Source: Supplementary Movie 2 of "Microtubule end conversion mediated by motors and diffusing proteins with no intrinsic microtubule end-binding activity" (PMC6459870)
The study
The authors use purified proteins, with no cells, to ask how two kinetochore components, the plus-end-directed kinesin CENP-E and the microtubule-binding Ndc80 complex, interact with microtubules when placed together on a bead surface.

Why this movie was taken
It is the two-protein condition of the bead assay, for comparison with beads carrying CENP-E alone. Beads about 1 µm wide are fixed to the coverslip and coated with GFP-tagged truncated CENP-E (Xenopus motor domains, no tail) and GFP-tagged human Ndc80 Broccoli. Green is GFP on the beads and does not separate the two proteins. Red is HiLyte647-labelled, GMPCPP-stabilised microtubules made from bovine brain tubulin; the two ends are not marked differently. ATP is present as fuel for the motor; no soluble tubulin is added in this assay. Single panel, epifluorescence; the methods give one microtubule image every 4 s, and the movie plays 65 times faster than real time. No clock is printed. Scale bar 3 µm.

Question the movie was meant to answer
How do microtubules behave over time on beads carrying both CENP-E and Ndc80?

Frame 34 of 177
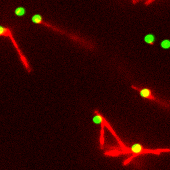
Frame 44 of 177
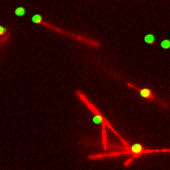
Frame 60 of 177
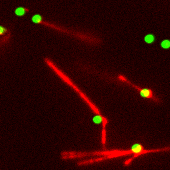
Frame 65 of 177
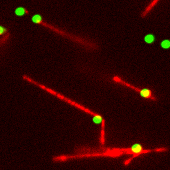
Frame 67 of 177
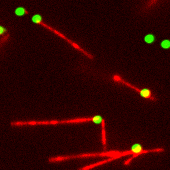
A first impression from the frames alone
End-held microtubule stays within a narrow range of directions for minutes, so the tether may not be a free hinge. Seen: the projected direction of this microtubule stays within roughly 20 degrees in the sampled frames for more than 9 minutes, although it moves by several degrees between images and tilts through focus. Over a similar hold the central bead's 12 µm microtubule covers a range several times larger. Inference: a freely jointed rod of this length in water should diffuse through a much larger angle in minutes, even allowing for blocking by bead and glass. The contact probably has angular stiffness, for example several Ndc80 or CENP-E molecules gripping the last few hundred nanometres of wall, or the tip lying along the bead surface. The notes call all these tethers flexible; they may differ in how many molecules hold them.

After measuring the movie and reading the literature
One end-held microtubule looks clamped, not freely hinged
One 10 µm microtubule, held by one end on a bead carrying two kinetochore proteins, stayed within a narrow range of directions for minutes and wobbled mostly by bending along its own length, as if its end were gripped at an angle, while a similar one on a nearby bead swung widely.

When a kinesin drags a microtubule across a bead until only its plus end is held, the simplest picture is a rod on a loose joint. The first reader noticed one rod that barely turned. I tracked it in every frame.

The restriction is real, with a correction. From frame 34 to the end its direction spans 30 degrees, 17 degrees for the middle 90% of frames, and about 18 degrees in the cleanest stretch, frames 67-146. After frame 147 a second short microtubule joins its base and the direction shifts. A 12 µm rod on the central bead spans 64 degrees and jitters three times more per frame. The upper rod is not alone: 5 of 9 tracked episodes jitter by less than 3 degrees, although several of those are short, crowded or partly lateral.

A free joint cannot explain it. With the paper's viscosity a free rod should turn about 9 degrees between frames, and none of 20,000 simulated runs stayed within 18 degrees for 80 frames; tenfold extra drag gave 0.7%. The tip is not stuck to glass, because motion is largest there. The fast shape changes resemble bending from a fixed base, with hinge motion near zero, or up to 1.8 degrees if the microtubule is assumed much stiffer.

The shape test has limits. It also called the swinging rod clamped, with implausible stiffness, and it halves added hinge motion of 1-2 degrees. I therefore rest the case on amplitude; the clamp is shown for one tether of one that could be tested cleanly.

The cause is untested. The central rod held steady while overhanging its bead and swung once its trailing end arrived, which hints that angular freedom depends on how much wall is engaged, but that is one microtubule. With the paper's spring and density I calculate rocking of about 16 degrees for 40 nm of overlap and 1-3 degrees for 125-250 nm. A longer contact than the modelled 20-40 nm, or static sticking, would both fit; the slow creep despite sub-second Ndc80 bonds keeps sticking alive.

The source paper already proposes that several molecules grip one side of the wall obliquely (Fig. 10). In what I read it measures no angles. Pivoting has been analysed this way at yeast spindle poles, with a free joint (PMC3983083). An EB1 tether is similarly steady and a defocused Ska1 tether is not, so steadiness is not specific to Ndc80. Many tethers, varied Ndc80 density and an inactive-protein control would decide it.

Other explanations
1. Static or nonspecific sticking of the end (inactive motor, bead or nearby glass): about 0.25. For: the slow angular creep (roughly 0.1 deg²/s, my estimate from the MSAD of) looks slow for Ndc80 bonds each lasting <0.5 s. Against: the microtubule glided in normally up to about frame 34, and its direction shifts at 66-67 and after 150. Not excluded.

2. Free hinge with ordinary diffusion: <0.02. Refuted by step size and range.

3. Far tip stuck to glass: <0.03. The tip moves most (fast sd 0.36 µm at 8.5 µm) and the base least.

4. Steric confinement by bead, glass, a neighbour or an unlabelled object: about 0.1. Nothing visible flanks the rod in 67-146.

5. Incomplete transition, i.e. still laterally bound with a longer overlap: a version of the best explanation. For, in one microtubule: the central rod held about 232-238 deg in frames 48-62 while still overhanging its bead and began wide swings at about 63-66 as its trailing end reached the bead. That is n = 1.

6. Tracking or focus artefact: <0.03; visible by eye and in the polar kymograph.

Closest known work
Nearest opened: PMC6459870 (source) for the contact: same tethers, explained by multi-molecule oblique wall binding. Nearest opened for the method: PMC3983083: astral microtubule pivoting at the yeast spindle pole measured by MSAD and compared with a free-joint rod; there MSAD grows linearly and the joint is treated as free. What is left as new: a measured restriction of direction for one end-held microtubule on CENP-E/Ndc80, too narrow for a free joint.

Abstracts only, not opened: PMC6533735, PMC4127178, PMC4863148 (pivoting around spindle poles); PMC9675032 (Ndc80 stiffness at microtubule ends under axial force); PMC12056559 (simulated motor patch that dynamically clamps a pinned filament). Swivelling of a microtubule on a single kinesin versus orientation by several is a lead from memory, not verified; one search for it found nothing direct.

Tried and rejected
First shape fit with a poorly scaled optimiser left the hinge-only and clamp-only models stuck at their start values; redone. Bending fit on other tethers: central 67-125, central late, lower and right gave implausible persistence lengths (0.09-0.45 mm), probably from neighbours, outliers or base motion, so not used as evidence; central 50-62 gave a plausible 1.6 mm but has only 8 usable rows and is a lateral phase. Frames 155-177 of the upper rod also favour a clamp (0.73 mm) but a second microtubule has joined. Slow sliding of the end: far end goes 9.5 to 10.0 µm over frames 34-125, equally explained by flattening of tilt. Tracking a second EB1 tether failed.

